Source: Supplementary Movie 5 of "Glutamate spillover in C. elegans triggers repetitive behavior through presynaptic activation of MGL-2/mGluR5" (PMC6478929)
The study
The authors remove the glial glutamate transporter GLT-1, or ablate the CEPsh glia that surround the worm's main neuropil (the nerve ring), and ask how this affects neuron activity and crawling behaviour.

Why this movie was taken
It is the wild-type example from a touch assay; a companion movie shows a glt-1(ok206) mutant. According to the methods, first-day adults are placed singly on a 6 cm agar plate freshly covered with a thin bacterial layer, and the anterior part of an animal that is moving forward or paused is touched with a thinly pulled, blunt-ended glass capillary. Single panel, greyscale transmitted-light view with one worm; no fluorescent marker or colour code. Images were taken at 5 frames per second and the movie is presented at 4X speed; some frames of the file are repeats. No clock or scale bar is given, and the time of the touch is not stated.

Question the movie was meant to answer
How does a wild-type worm move before and after a single mechanical stimulus to its anterior end?

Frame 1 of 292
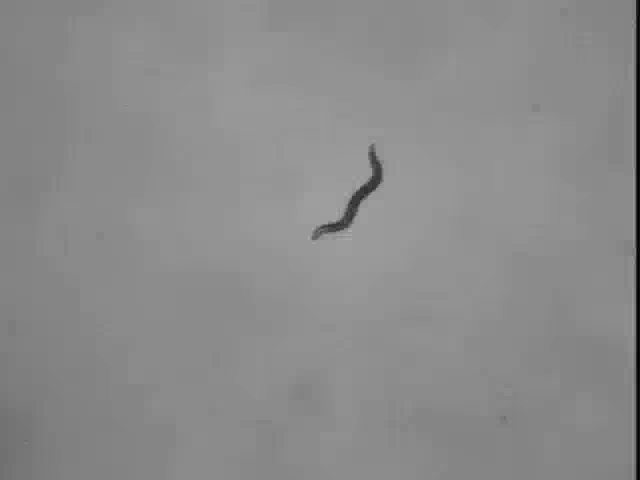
The adult worm lies on its side in a shallow S of alternating bends, the posture of crawling, made when body-wall muscle contracts on one side while the opposite side relaxes. In C. elegans, B-type motor neurons, driven by AVB and PVC interneurons, send these bends from head to tail for forward travel; A-type motor neurons, driven largely by AVA, AVD and AVE, send them from tail to head for reversal. Gentle anterior touch normally excites the ALM and AVM receptor neurons, which tip this balance toward backing up, often followed by a turn. Many of the connections that set the balance lie in the nerve ring, where glutamate is a major transmitter and CEPsh glia clear it through GLT-1. This animal has that transporter intact, so it should show how an escape begins and ends with normal clearance.

No capillary is in view, so this is probably the state before touch. The paler, blunter end is probably the head, where the translucent pharynx lies ahead of the dense, light-absorbing intestine; the opposite end tapers like a tail. The bends are moderate, with no deep turn, but one posture cannot tell forward movement, reversal or pause apart.

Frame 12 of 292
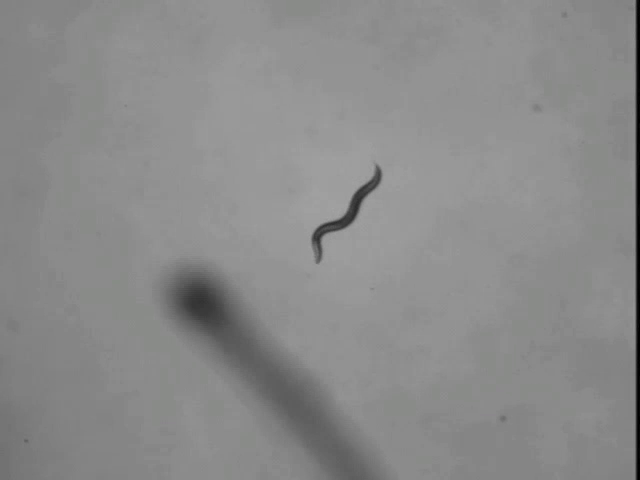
The worm is crawling forward, so this is its baseline before the touch. The paler, blunt end leads and the tapered end is drawn in behind it, which supports calling the paler end the head. The animal advances by roughly a fifth of its body length. As it does so, the head swings into a new bend while the older bends stay nearly fixed on the agar and the body slides through them, so relative to the body each bend travels tailward. That is the pattern expected when the AVB and B-type motor neuron circuit dominates. In other work, B-type neurons sense the bend of the segment ahead and pass it back, which could explain how the trunk follows the head's track.

The capillary has come in and is sharpening as it is lowered, but it is still out of focus and clear of the worm. Forward crawling continues without a pause, so its approach alone has not triggered backing.

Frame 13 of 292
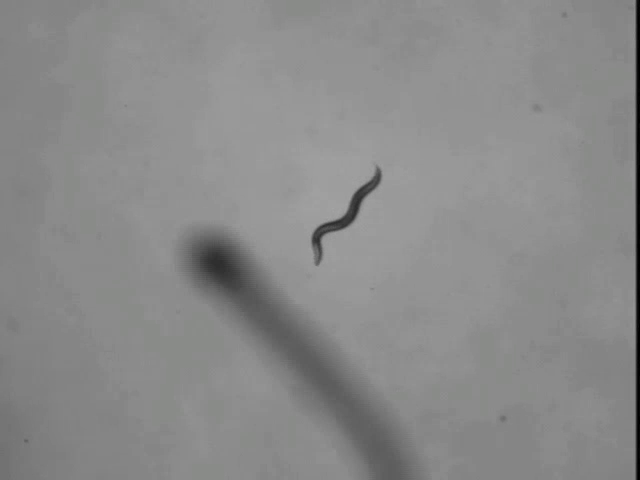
The worm is still crawling forward under the same motor program. The head tip and the tail tip each advance by only about 2% of body length along the existing track, and the bends keep their shape. That small step matches the average pace since the start, so it gives no sign of slowing or backing.

The capillary has swung nearer the head, but it remains strongly blurred and separate from the animal, so it is probably still above the agar. In other work, the gentle-touch receptor neurons, including ALM and AVM, respond when force deforms the body wall and opens MEC-4-containing channels along their processes. With no visible contact, these neurons have probably not yet been driven strongly enough to shift the balance toward AVA and the A-type motor neurons. One brief step cannot exclude weaker sensory activity that leaves movement unchanged.

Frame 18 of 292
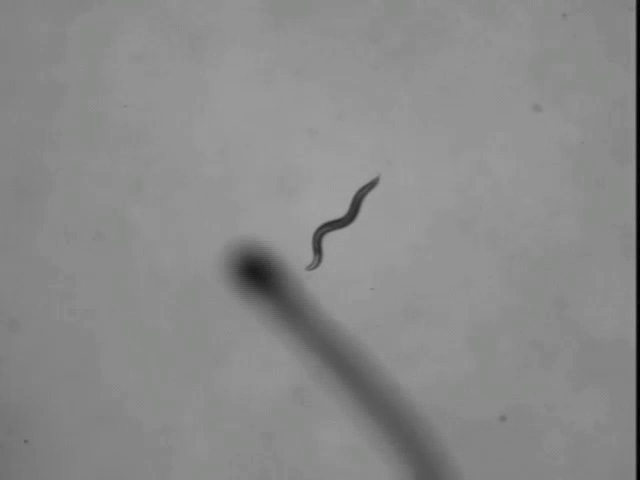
The worm keeps crawling forward and starts its next head bend, so the motor program has not switched to escape. The head tip curls to the side opposite the bend just behind it, as the next half-cycle of undulation should. Muscle on the inner side of this new curve is probably contracting while the other side relaxes. In other work, head motor neurons such as SMD and RMD drive such bends, and the GABAergic RME neurons limit their depth.

The trunk bends stay nearly in place while the tail is drawn forward by about 8% of body length, and the hook at its tip straightens as the last bend runs off the end.

The head curls toward the capillary, which is closer but still blurred and probably above the agar. The curl is therefore not a withdrawal, and the undulation rhythm explains it without any touch, though a sensory influence on its timing cannot be excluded. No deformation of the head is visible.

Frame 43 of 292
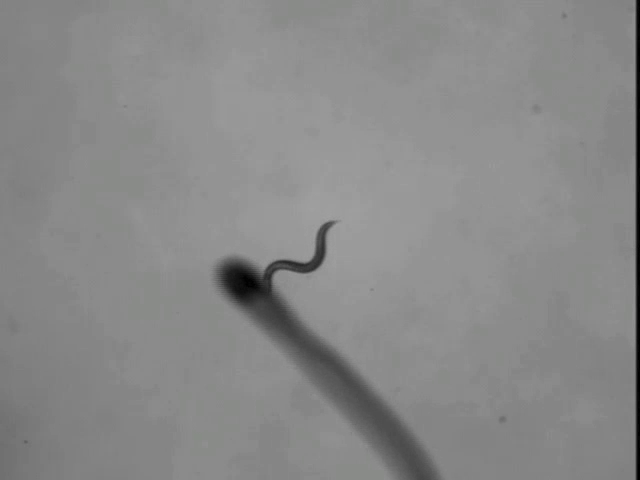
The worm is still crawling forward, with no sign of an escape. The tail is drawn in by roughly 45% of body length at about the earlier pace. The curl begun in the last note becomes a full bend, then the head swings to the opposite side. That first bend stays almost where it formed on the agar and now lies in the mid-body, as the trunk follows the head's track. The B-type motor neurons therefore probably still drive the wave, with head muscle alternating ahead of them.

The head has moved beneath the image of the capillary, close behind its tip. Overlap alone does not show contact: the glass is sharper but still blurred, and the head shows no recoil or halt. ALM and AVM have probably not been driven past the threshold for backing. A light touch that fails to trigger reversal, or one just beginning, remains possible because the head tip is partly obscured.

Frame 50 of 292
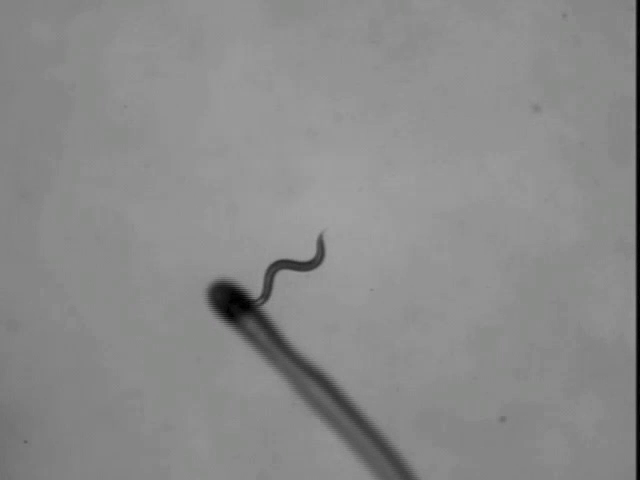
The worm is still in its forward program, and escape has not begun. The tail slides in along the existing track by roughly 14% of body length, about the earlier pace, while the trunk bends hold their places on the agar. B-type motor neurons therefore probably still drive head-to-tail waves, with no visible drop in their output. Just behind the head, the neck now curves to the side opposite the previous bend, carrying the head in under the capillary's tip. This continues the head swing already under way and is the next half-cycle of undulation, not a recoil.

The glass is sharpening and following the head, so it is probably being lowered toward the receptive fields of ALM and AVM. Contact may be imminent or just starting, but the glass hides the head tip and the visible neck is not dented. If touch has occurred, its signal has not yet shifted the motor circuit toward AVA and the A-type neurons.

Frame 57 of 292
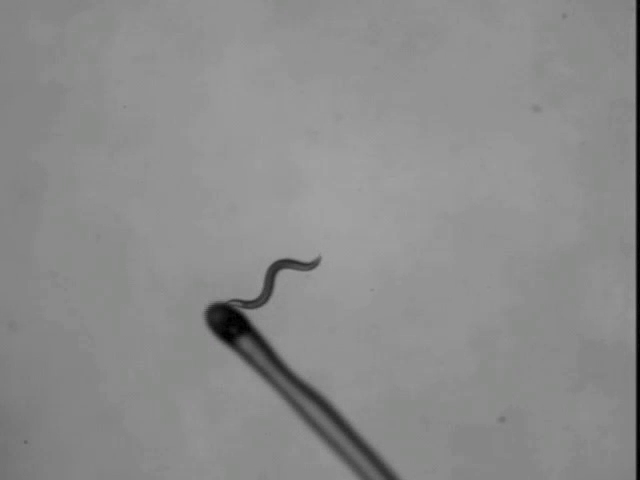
The worm is still running its forward program, and no escape has begun. The tail slides along the established track by close to a fifth of body length, at about the earlier pace and with no halt or backward step. The trunk bends keep their places on the agar, while the neck bend begun in the last note deepens into a full curve and the front of the head starts to turn back the other way. This is the next half-cycle expected from alternating head muscle, with B-type motor neurons probably still passing each bend tailward.

The glass, now sharper and therefore probably closer to the agar, passes over the neck and then lies beside the head. The exposed neck shows no dent or recoil, though the head tip is still partly hidden. ALM and AVM have probably not yet been pressed hard enough to recruit AVA and the A-type neurons. A light contact, or a signal still too recent to reach the muscles, would look the same.

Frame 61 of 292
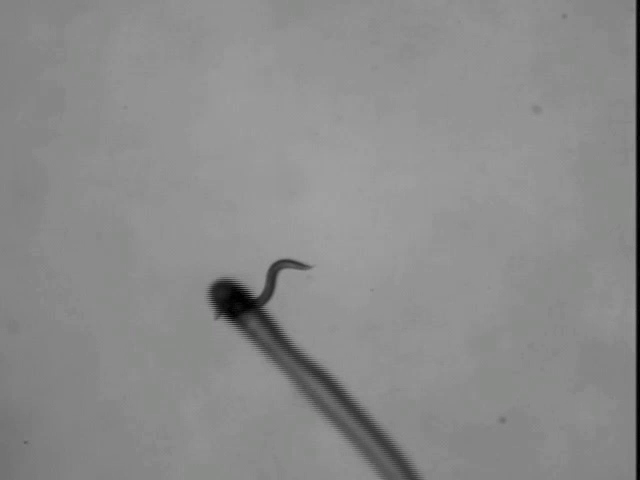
The worm is still in its forward program, but the capillary is now crossing its anterior and may be delivering the touch. The tail slides in by a little under a tenth of body length, close to the earlier pace, and its hook straightens as the last bend runs off the end. The exposed trunk bends hold their places, so B-type motor neurons are probably still driving the wave. A pointed tip, probably the nose, emerges beyond the glass, consistent with the head continuing its swing to the other side.

The glass is sweeping quickly enough to smear within the frame and hides the neck, where ALM and AVM endings lie. If it presses the cuticle, MEC-4 channels could already be opening, but no dent or recoil can be seen. In other work, reversal follows gentle touch within about a second, so the lack of backing here does not exclude contact: AVA and the A-type neurons may not yet have taken over.

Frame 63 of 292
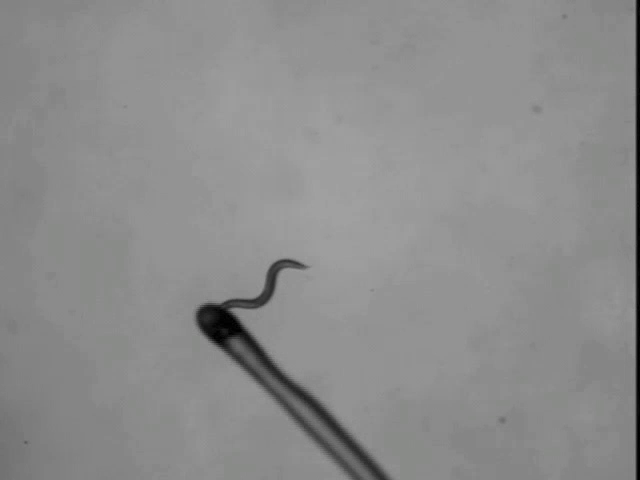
The worm is still in its forward program as the capillary completes a sweep over its anterior, so if the touch has been delivered, the motor circuit has not yet visibly responded. The tail slides in by another 3–4% of body length, close to the earlier pace, and the trunk bends hold their places on the agar. B-type motor neurons are therefore probably still driving the wave.

The glass has moved off the neck, which now shows a smooth, shallow curve with no lasting dent or recoil, and it covers the head tip instead. The sharper glass is probably close to the agar, and this path across the head suits a stroke over the ALM and AVM receptive fields, although contact itself cannot be seen. Pressure on the hidden nose could also excite ASH, FLP and OLQ, which in other work promote backing. The interval is at most about 0.4 s, so a signal through AVA and the A-type neurons could still be on its way to the muscles.

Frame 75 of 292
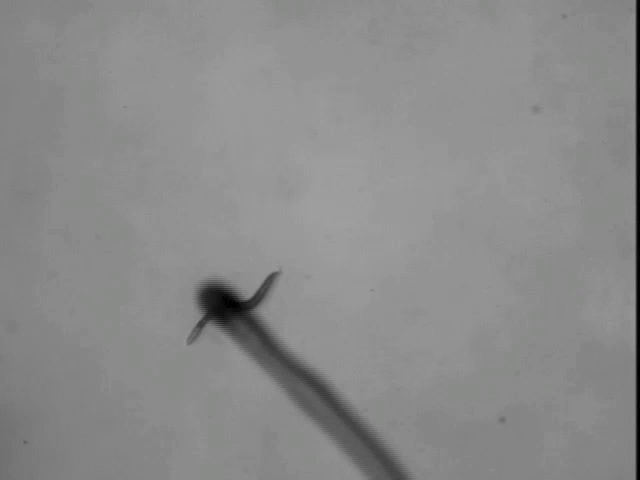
The worm holds its forward program while the capillary is lowered onto its anterior, and breaks it only at the end, when escape probably begins. The glass recrosses the neck, then stays over the head and neck in its sharpest focus of the approach for about a second, so it is probably nearest the cuticle here. This is the likeliest moment for pressure to reach ALM and AVM, although contact is not visible. Meanwhile the tail slides forward by roughly a quarter of body length with no slowing and the nose pushes out beyond the glass, so B-type motor neurons were probably still driving the wave. That makes it less likely that the earlier passes were effective touches.

In the last 0.2 s the tail tip stops and shifts about 4–5% of body length backward and sideways. The rear trunk leaves its track as its bend opens, and the head straightens as the nose sweeps across by about a fifth of body length. AVA and the A-type neurons may now be starting to override forward drive. The capillary moves and blurs at the same moment, probably lifting away, so it could have dragged the body. A shift this small is not yet a reversal; sustained tail-first movement would be the test.

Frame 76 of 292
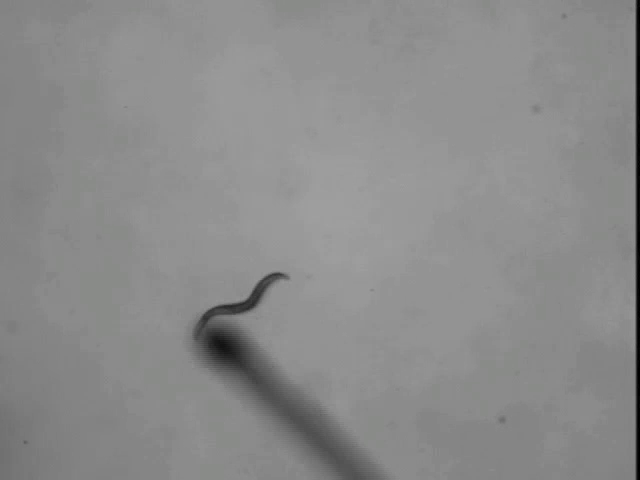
The worm is now backing up: the escape reversal has begun. In a single 0.2 s step the tail tip moves outward by roughly 7–8% of body length and the nose withdraws by a similar amount, a little over twice the forward pace. Both ends shift tailward, so this is more than a local head recoil. A new bend forms at the leading tail, as expected if A-type motor neurons are starting waves there while forward drive through AVB and the B-type neurons falls.

The glass is more blurred, probably lifting, and moves toward the head as the body retreats the other way. That makes dragging a poor explanation, so the small backward shift in the last note was probably the reversal's onset. ALM and AVM have probably been activated and recruited AVD and AVA, though contact itself was never visible. The change from forward to backward took less than half a second, but the delay from touch cannot be measured without a visible contact, and GLT-1's contribution cannot be judged from this animal alone.

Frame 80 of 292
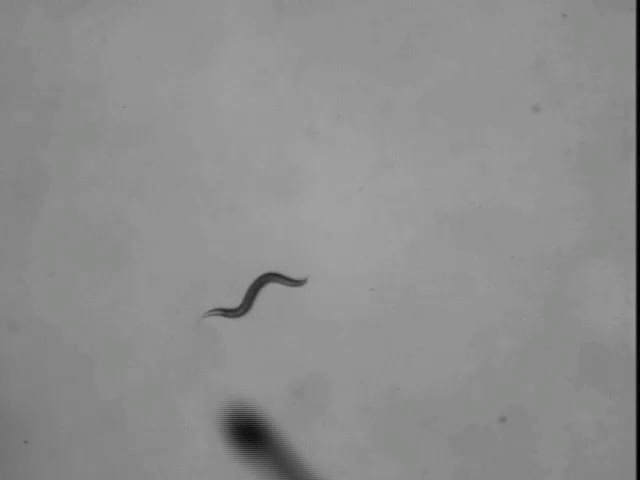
The escape reversal continues after the glass has clearly withdrawn, so the motor circuit is now sustaining backward movement by itself. The tail leads outward by about 17% of body length in two steps of 0.2 s, while the trunk bends stay nearly in place on the agar. Relative to the body, the bends therefore travel headward. A new opposite bend begins at the tail tip, and the head's curve straightens as it is drawn in. This is the wave expected from A-type motor neurons driven by AVA, and it excludes dragging.

The pace, about 0.4 body lengths per second, is more than twice that of forward crawling, so the escape is a vigorous run and not a slow withdrawal.

The head no longer swings from side to side. In other work, RIM releases tyramine during anterior-touch escape and relaxes head and neck muscle through LGC-55 (PMC3614513). That may be happening here, but the head could simply be following the trunk's track, and the interval is too short to tell.

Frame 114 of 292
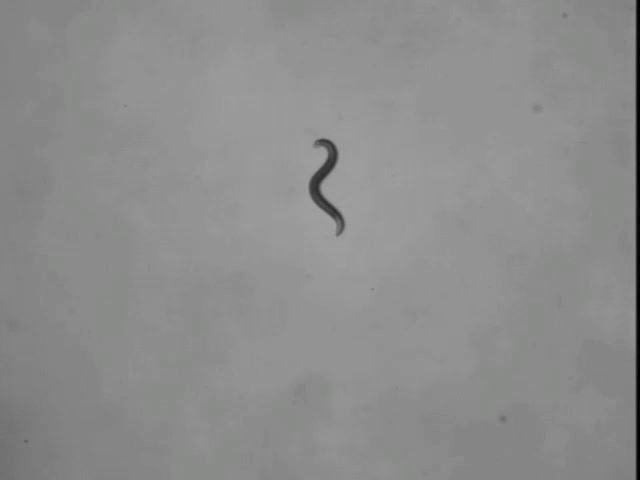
The worm sustains its escape reversal well after the capillary has left view, so the reversal outlasts the stimulus. The tail leads the animal back by roughly one and a half body lengths along its path. New bends start at the tail on alternating sides and then stay almost fixed on the agar. One bend, for example, lies in mid-trunk and later surrounds the head end, so waves still travel headward, as A-type motor neurons driven by AVA would produce.

In other work, AVA and its partner premotor interneurons carry several glutamate receptors, including the NMDA-type NMR-1 (PMC4121140); slow currents through such receptors may be sustaining the reversal here.

Backing slows by more than 40% in the later half, from about 0.4 to 0.2 body lengths per second, and almost stalls for about half a second before picking up again. It is now only a little faster than the forward crawl, so the backward drive is probably waning. The head follows the trunk's track closely, without extra swings. This fits tyramine suppression, but passive following remains possible.

Deep tail bends, deeper than those of forward crawling, have redirected the retreat, but no forward crawling or turn has begun. How cleanly this reversal ends will be more informative than its length.

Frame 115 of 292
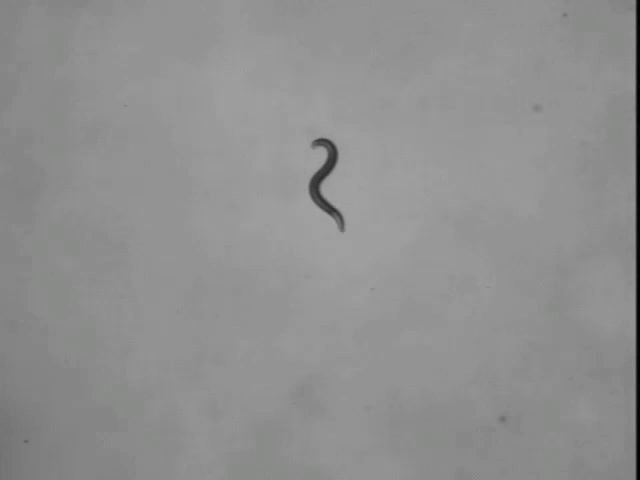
The worm is still backing, but its head has stopped simply trailing the trunk. The tail slips outward by about 3% of body length, extending the bend it was already making, and the trunk bends stay almost fixed on the agar. Relative to the body the wave still travels headward, as A-type motor neurons under AVA would drive it.

The curve at the head opens, and more than the retreat alone would open it: the nose leaves the path laid down by the trunk by about a third of a body width, toward the outer side of the bend. Earlier in the retreat it stayed within about a sixth. This could be the start of an active head bend, with SMD and RMD driving muscle on the side opposite the old curve, and it would fit tyramine suppression beginning to fade. One step of this size could also be a passive slip, so a continued swing to that side would be the test. The pale pharyngeal region ahead of the dense intestine stands out at this trailing end, supporting its identity as the head.

The backward step is no smaller than others late in the retreat, so by itself it does not show that the reversal command has ended.

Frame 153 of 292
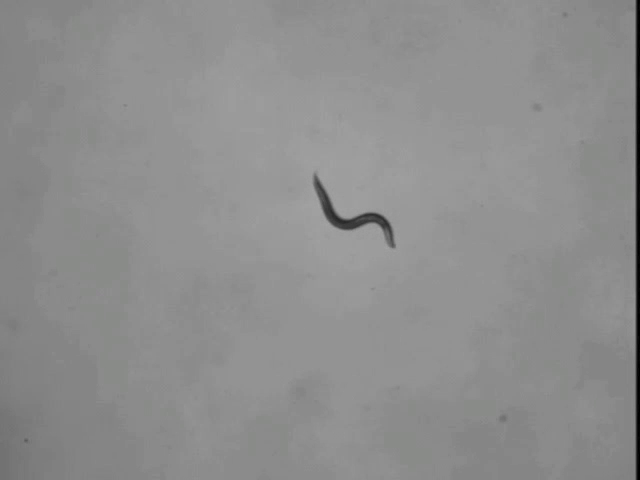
The escape reversal ends almost at the start of this interval, and the worm returns to forward crawling without a deep omega turn. The tail reaches its furthest point within about 0.4 s, then retraces its path, so backing lasted just under 6 s in all. The pale head leads again, starting slowly and then quickening, and pulls the tail in by a little under half a body length. New bends form at the head and stay nearly fixed on the agar as the trunk slides through them, so relative to the body the wave travels tailward again. AVA and A-type drive has probably fallen, letting AVB and B-type neurons regain control.

The head swings away from the side it curved toward at the end of backing as the body reverses direction, then bends the other way, so active head bending has returned. This fits tyramine suppression wearing off, with SMD and RMD driving the swings. The first swing is of ordinary depth, about 80° between head and neck, yet it points the new course roughly 50° away from the line of retreat. In other work an omega turn is a steeper first swing that turns the animal by more than 90° (PMC3614513).

For about 1.5 s at the end the worm makes almost no net progress, a pause or a brief back-and-forth. Prompt glutamate clearance may help a reversal end; whether this animal now goes forward or reverses again unprompted is the next test.

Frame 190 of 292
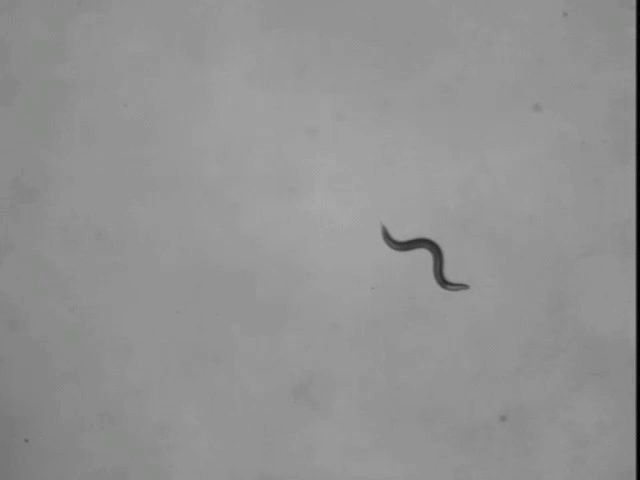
The worm has settled back into steady forward crawling, with no second reversal visible. The pause at the end of the last interval therefore did not become another backing bout. The tail slides in slowly at first and then about twice as fast, covering roughly three-quarters of a body length and regaining approximately the pre-touch pace.

The head completes about one full cycle of swings, each of ordinary depth. The first new bend stays nearly fixed on the agar while the trunk slides through it, ending nearer the tail. AVB and B-type motor neurons have therefore probably regained stable control, with head muscle alternating normally; any tyramine suppression has passed. The swings roughly balance, so the new heading is kept.

A command circuit still biased toward AVA might have backed up again without touch. Prompt GLT-1 uptake could help prevent such re-excitation, but this behaviour alone cannot show glutamate levels; inhibition or recovery within AVA could also end the escape cleanly.

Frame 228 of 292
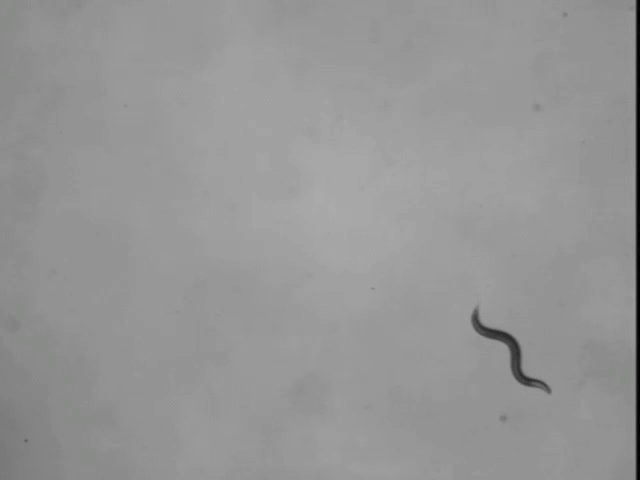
The worm keeps crawling forward at a regular rhythm, and the backing program does not restart. The tail is drawn in by roughly 1.2 body lengths in about 5 s, in steady advances with no halt or backward step. That is faster than before the touch, by about 1.3 to 1.5 times. AVB and B-type motor neurons therefore probably hold control, with AVA quiet enough not to interrupt them.

The head makes about two full cycles of side-to-side bending, and each bend is taken up by the trunk and passes to the tail. One early swing is a little deeper than its opposites, and the course curves slightly toward that side. This suggests gentle steering by unequal head-muscle contraction, not a turn belonging to the escape.

The brisker pace could be lingering arousal: in other work, touch receptor neurons signal through the peptide FLP-20 after a tap, and forward speed stays raised for up to two minutes (PMC6162336). FLP-18, co-released with tyramine, also speeds the forward run that follows an escape (PMC8932558). Ordinary variation is equally possible. The single touch has so far produced one visible reversal, as expected if glutamate from the escape is cleared before it can re-excite the circuit, though clearance itself is not seen.

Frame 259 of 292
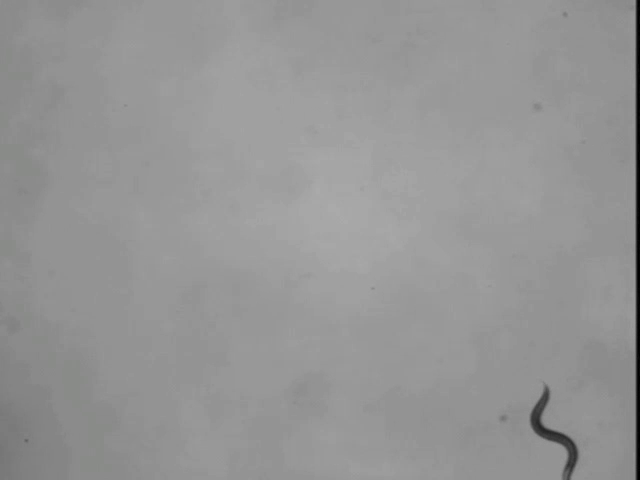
The worm keeps running forward, and the escape circuit still shows no sign of firing again. The tail is drawn in by about nine-tenths of a body length without a halt or backward step. That is roughly 1.3 to 1.5 times the pre-touch pace. The speed-up noted earlier therefore persists, which makes a momentary fluctuation less likely, but peptide arousal, stronger AVB drive or ordinary roaming could each explain it.

The head completes a little over one bending cycle. Each bend stays nearly fixed on the agar while the trunk slides through it, so the B-type motor neurons probably still pass it tailward. Successive swings to the two sides are about equally deep, so head muscle is alternating evenly; the course still curves slightly the same way as before, a mild drift and not an omega turn.

The nose has just left the field, so head behaviour can no longer be followed fully. AVA has not visibly regained control since the escape. This fits prompt glutamate clearance, but does not single it out.

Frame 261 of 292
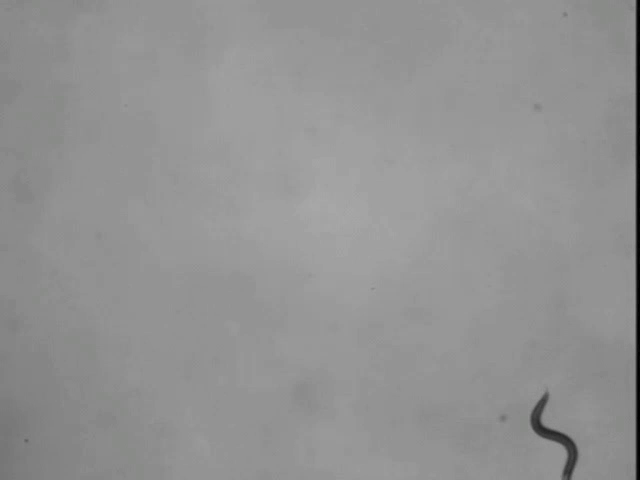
The worm continues its forward run, with no change of motor program. The tail tip slides in by about 5% of body length, in keeping with the brisk pace of the last interval, so forward drive through AVB and the B-type motor neurons is probably unchanged. The two visible trunk bends stay almost fixed on the agar as the body slips through them. The slight hook at the tail straightens as the tail enters the next bend, so the wave is still running off the tail end rather than starting there, as it did during the escape.

The anterior is now out of view, so head swings and any new bend at the nose cannot be judged. The tail remains a useful reporter: renewed AVA and A-type drive should push it outward, and it does not. So short a step adds little about how the escape was terminated or about glutamate clearance.

